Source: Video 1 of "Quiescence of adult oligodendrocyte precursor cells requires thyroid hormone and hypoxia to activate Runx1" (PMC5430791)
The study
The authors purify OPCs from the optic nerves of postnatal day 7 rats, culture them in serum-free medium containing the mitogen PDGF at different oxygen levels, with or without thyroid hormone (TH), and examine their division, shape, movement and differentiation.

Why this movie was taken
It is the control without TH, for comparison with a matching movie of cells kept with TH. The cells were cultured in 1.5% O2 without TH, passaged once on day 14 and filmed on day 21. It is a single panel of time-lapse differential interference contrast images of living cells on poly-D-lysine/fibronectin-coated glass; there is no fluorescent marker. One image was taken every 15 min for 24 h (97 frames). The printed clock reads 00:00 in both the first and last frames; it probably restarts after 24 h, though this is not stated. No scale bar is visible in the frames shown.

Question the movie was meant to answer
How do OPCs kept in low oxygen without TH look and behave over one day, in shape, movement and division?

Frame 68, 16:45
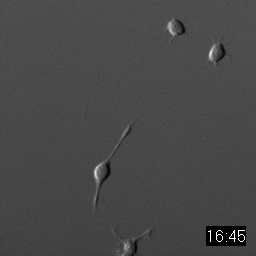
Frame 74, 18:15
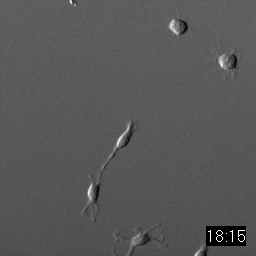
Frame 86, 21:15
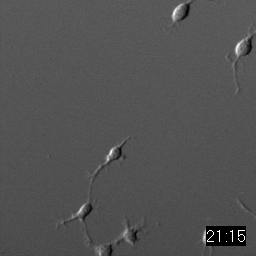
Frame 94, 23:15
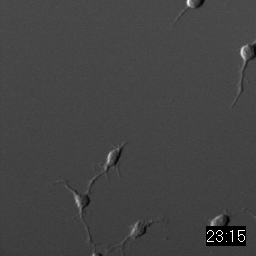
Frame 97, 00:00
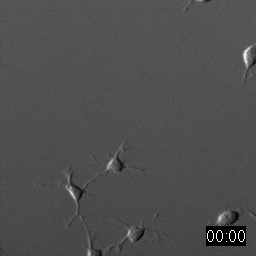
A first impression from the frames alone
Two compact cells repolarise nearly in step, in parallel directions. Frames: both cells are compact from about 15:45-16:15 to 18:30. By 19:45 each has a process pointing the same way; by 20:30 each has another toward the same opposite side, and both bodies then move that way, trailing the first process until they reach the field edge. Two cells repeating the same sequence, with similar timing and direction, is more than the notes remark on. Inference: if they are sisters they may share an inherited clock or polarity programme; otherwise a common soluble or substrate cue, or mutual repulsion earlier, could align them. It may be chance, with n=1 pair.

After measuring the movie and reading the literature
Two neighbouring cells set off roughly together
In one film, one pair of young rat glial cells, very probably sisters, drew in their long arms, sat compact for about three hours, then put out arms at similar angles within about an hour of each other and began moving the same way; nothing here shows that this is more than chance.

What cannot be tested comes first: the claim rests on one pair in one movie, and the test it needs, many sister and unrelated pairs in a wide field, is not possible here. The other three movies give no usable replicate, and the only other sister pair in this movie does not behave alike.

The event itself is there, in looser form than described. Two oligodendrocyte precursors near the top right, A (left) and B (right), lose their long processes by about 16:15 and sit compact until about 19:00. B then sends a process downwards, past 24 px from its centre at 19:00; A follows at 19:45-20:00. At 19:45 they point to 295 and 285 degrees. Upper processes both point to 65 degrees at 20:30, and over frames 80-87 the bodies move at 59 and 47 degrees. B's anchored lower tip and the different motion of other cells rule against drift.

Three details weaken 'the same sequence'. B kept filopodia and tried a lower process earlier. A's two processes appear together, whereas B's are 1.25-1.5 h apart. Only A leaves the field; B stalls at the right edge.

The 'newcomer' is very probably B's sister: a trace of process stayed at the top edge until the body came back about two hours later. This is inference.

How surprising is the match? The process patterns of A and B correlate at 0.49 over frames 79-86; 5.9% of 8,135 overlapping comparisons among other cells and times reach that. The figure is 0.1-1% for A against others but 4.5-11.3% for B and 32% for one other pair. Rotation shows the angles do agree. Yet over all 11 usable windows A-B directions agree only modestly (mean cos 0.45), and non-sister pairs match or exceed it: B-C 0.64, A-C 0.64, A-D 0.55, with 3-6 windows each.

Chance is the best account. A pause after A's process came close to B at 14:15-15:30 is possible, but repulsion does not predict parallel departure. A field-wide cue is unlikely because the lower cells moved differently. A lineage programme fits the known correlation of sister cycle times (0.62) but is not supported here.

The paper says only that these cells are highly motile and divide fast; Fig. 3 and the supplement's text do not cover sister or process timing. Repolarisation of bipolar glia is known, as is sister similarity. What remains is one post hoc resemblance of unknown cause.

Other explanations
1. Contact-triggered pause, then repolarisation (about 25%). For: A's process came close to B at frames 58-63 (centres 40 px apart at frame 61), then withdrew, and both compacted. Against: B was already reshaping by frames 56-59; contact is not resolved; repulsion predicts opposite, not parallel, departure. Untested.
2. Inherited clock or polarity programme (about 10%). For: sister identity is likely; sister progenitor cycle times correlate, 0.62 without TH. Against: mitosis was about 11 h earlier; A-B profiles at frames 57-65 were uncorrelated (-0.51 to 0.26); order differs; the other sister pair does not do it. Untested.
3. Shared local cue towards the upper right (about 8%). For: same direction at 60-70 px separation. Against: D moves left and C1 and C2 move down-left in the same hours. A cue confined to that corner is not excluded. Untested.
4. Stage drift, flow or DIC shading (about 2%). Against: anchored tip and differently moving cells. DIC shear can bias visible angles; the pooled comparison carries the same bias.

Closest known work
Nearest opened: PMC1481529, time-lapse of oligodendrocyte progenitors in which sister division times correlate (0.62 without TH, 0.49 with TH). Same: sister similarity in timing in this cell type. Differs: cycle length, not process timing or direction. Left as new: only that in one pair processes re-formed at similar angles within about an hour; not shown to be more than chance.
PMC3522601 (opened): single Schwann cells switch spontaneously between multipolar, bipolar and unipolar forms; soma follows the leading process. Same: repolarisation cycle; differs: Schwann cells studied singly.
PMC9413677 (opened at passages): fibroblast sisters resemble each other more than mother or progeny; differs: no process direction in the passages read.
PMC6039982 (opened at passages): sister A549 cells share morphology and death mode; differs in cell and trait.
PMC5903643 (opened): model citing OPC self-repulsion on filopodial contact; differs: no parallel departure.
PMC3807738 (Hughes 2013): not available.
From memory, unchecked: Albrecht-Buehler 1977 on daughter 3T3 cells with identical or mirror-image paths; my search did not find it.

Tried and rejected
An early null (59 windows, none reaching the observed value) fixed A's window and used few partners; fuller comparisons gave 8.5% (including merged tracks) and 5.9%, so the early figure is not relied on. Stepwise displacement correlation peaks at 0.35-0.44 for lags of -1 to -3 frames and is 0.21 at zero: short series. In a check tracks C1/C2, u/v and w/x merged; their pair values (up to 1.0) are discarded, and B against the merged C track reached 0.54 at frame 85, above A-B's 0.49, which also counts against a special A-B match. Video 3 track 'a' broke and was redone. Positions of A after frame 86 and B after frame 87 are biased by the image edge. A persistent-spot drift test found only the burnt-in clock, so drift was judged from an anchored tip and other cells.

